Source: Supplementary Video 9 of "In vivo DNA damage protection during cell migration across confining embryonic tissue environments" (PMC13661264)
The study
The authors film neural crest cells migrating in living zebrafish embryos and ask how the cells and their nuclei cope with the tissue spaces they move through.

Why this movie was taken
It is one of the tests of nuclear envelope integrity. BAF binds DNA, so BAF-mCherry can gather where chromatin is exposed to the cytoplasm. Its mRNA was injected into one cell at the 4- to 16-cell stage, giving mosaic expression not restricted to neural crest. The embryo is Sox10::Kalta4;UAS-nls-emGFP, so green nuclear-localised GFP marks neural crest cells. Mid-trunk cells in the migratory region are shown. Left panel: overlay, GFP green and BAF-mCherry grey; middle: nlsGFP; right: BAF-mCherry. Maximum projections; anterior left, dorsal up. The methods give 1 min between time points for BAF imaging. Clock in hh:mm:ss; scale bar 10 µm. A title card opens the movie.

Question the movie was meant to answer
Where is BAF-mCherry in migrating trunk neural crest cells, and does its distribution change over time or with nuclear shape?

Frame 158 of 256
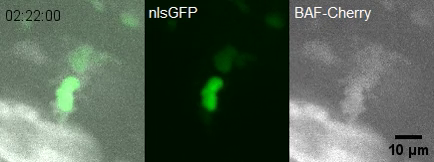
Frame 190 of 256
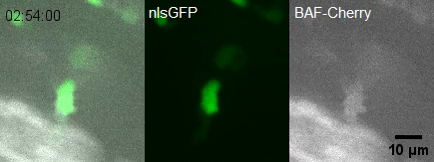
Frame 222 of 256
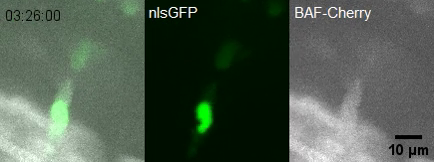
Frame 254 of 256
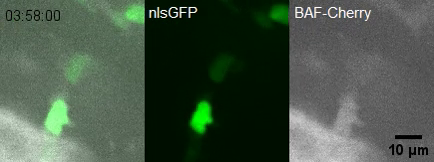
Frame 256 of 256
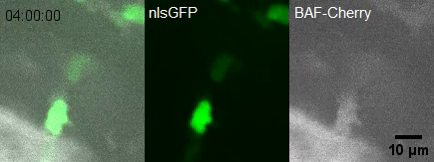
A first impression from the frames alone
Nucleus jumps ventrally rear-first, extends a hooked tip, then recoils. Seen: after a long stall the nucleus advances 4-5 µm in about three minutes. Its rear completes the move before the front, so it is briefly short and compact. A hooked ventral tip follows, is gone within minutes, and the nucleus recoils by nearly 2 µm. The follower does not move with it. Known: migrating cells can advance the nucleus by rear actomyosin contraction or by pulling from the front. Inference: rear-before-front timing favours a push or a sudden release at the rear, and the recoil suggests stored elastic load or lost front adhesion. A stick-slip nuclear step in vivo may be the movie's most informative mechanical event.

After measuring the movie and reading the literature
Crest cell nucleus lurches forward, then springs back
Once in a four-hour film of a living zebrafish embryo, the nucleus of one neural crest cell lurched about 4.5 micrometres forward in three to four minutes, rear end first, while the visible ends of the cell stayed nearly still, and then slid back almost half way.

One nucleus, in one film, makes one complete jump and backslide. Between frames 218 and 222 the nucleus of the leading crest cell shoots ventrally by about 4.5 µm, the largest three-minute movement in four hours. The rear goes first and finishes within two minutes; the front moves from the same first minute, more slowly, and catches up as a thin hooked lobe. The hook is lost by frame 224 and the nucleus slides back about 2 µm.

What could not be tested comes first: there is no depth information and no marker of force or adhesion, so the cause is open. The signal brightens as the projected area falls by 22%, so part of the compaction may be tilt.

The embryo itself shifts by up to about 0.7 µm in these minutes. Registered to other tissue, or measured against the follower nucleus, the jump remains: the leader-follower gap opens from 18.0 to 22.5 µm and settles at 20.4 µm. The two references disagree about what is kept. Against the follower, 2 to 2.5 µm remains; against the muscle landmarks almost nothing does by frame 250. The 'long stall' was a slow creep.

The faint cytoplasmic signal adds that the tail edge moves about 1 µm while the nuclear rear moves 5 µm, and the leading tip hardly moves. The nucleus moves within the cell. That counts against sudden detachment of the cell rear. Rear-first shortening favours some drive or release behind the nucleus, without showing it.

Other films give mixed support. In Video 7, two of the three largest steps are rear-led, one beginning from an hourglass nucleus; the third is front-led, and no backslide follows the rear-led ones. In Video 15, the rear is ahead in three of five large forward steps, and all five are followed by further advance. Premigratory nuclei also make fast steps. Sampling at two to three minutes could miss a short backslide. A second excursion of the same cell, at frames 42-47, matches only in part: the front stays out.

The text passages I found do not discuss nuclear stepping or recoil, but the figures for this experiment were not available to me. In tumour cells, a deformed nucleus speeds forward as it frees its rear and rounds up; the authors ask whether this happens in development. This film offers one plausible in vivo example, with a partial backslide as the only new feature.

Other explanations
1. Tilt or roll in z (about 20% as main cause). For: area falls 22% while the nucleus brightens (saturated pixels 12 to 106), and a field shift happens in the same minutes. Against: centroid moves about 4.5 µm relative to the follower and to its own cell ends. Decisive test, z-stacks, cannot be run.
2. Front pull (about 20% as main cause; may contribute more often). For: front moves in the same first minute, then makes a thin lobe. Against: nucleus shortens first.
3. Rear of the cell detaches and snaps (about 5%). Against: tail edge moves about 1 µm. For: the trailing cytoplasm does change from broad to tapered.
4. Embryo twitch or drift as whole cause (about 3%). Landmarks shift 0.3-0.7 µm, in y opposite to the jump; the jump stays 4.5 µm after registration. A tissue movement could still have triggered it; not testable.
5. Front adhesion loss causing recoil (low). Tip stays at 61.6-61.9 µm during the recoil, near 62 before; later it reads about 61, and adhesion itself was not imaged.

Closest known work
Nearest, opened: PMC6627020, Krause 2019. HT1080 cells in collagen and microdevices; forward speed peaks coincide with rear release, rounding and shape recoil of the deformed nucleus, about half a diameter per peak, 0.87 against 0.15 µm/min. Same: fast nuclear step with rounding. Different: cultured tumour cells, and their recoil propels forward. Left as new: one in vivo crest example, and a partial backslide after the step.
Opened: PMC11338266, Stöberl 2024. Pulling plus pushing in hydrogel channels, reversible nuclear volume loss up to 11%. Different cells, no embryo.
Not opened, leads only: PMC7490296 (saltatory neuronal migration); PMC4893160 and PMC9129880 (trunk crest leader cells).

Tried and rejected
Leading process retracting before the jump (tip leaves the crop edge at 217-218): explained by field drift. Backslide before the jump: mostly drift. Complete loss of the jump by the film's end in the landmark frame: not accepted because the follower drifts the same way, but the two references do disagree. Nuclear volume loss: not measurable (projection, saturation). BAF at the jump: no obvious focus on the nucleus by eye, not quantified. Search for jump-and-recoil in Videos 7, 10, 15: no matching backslide; 2-3 min sampling could miss one lasting two minutes, and Video 7 and 10 were not drift-corrected.

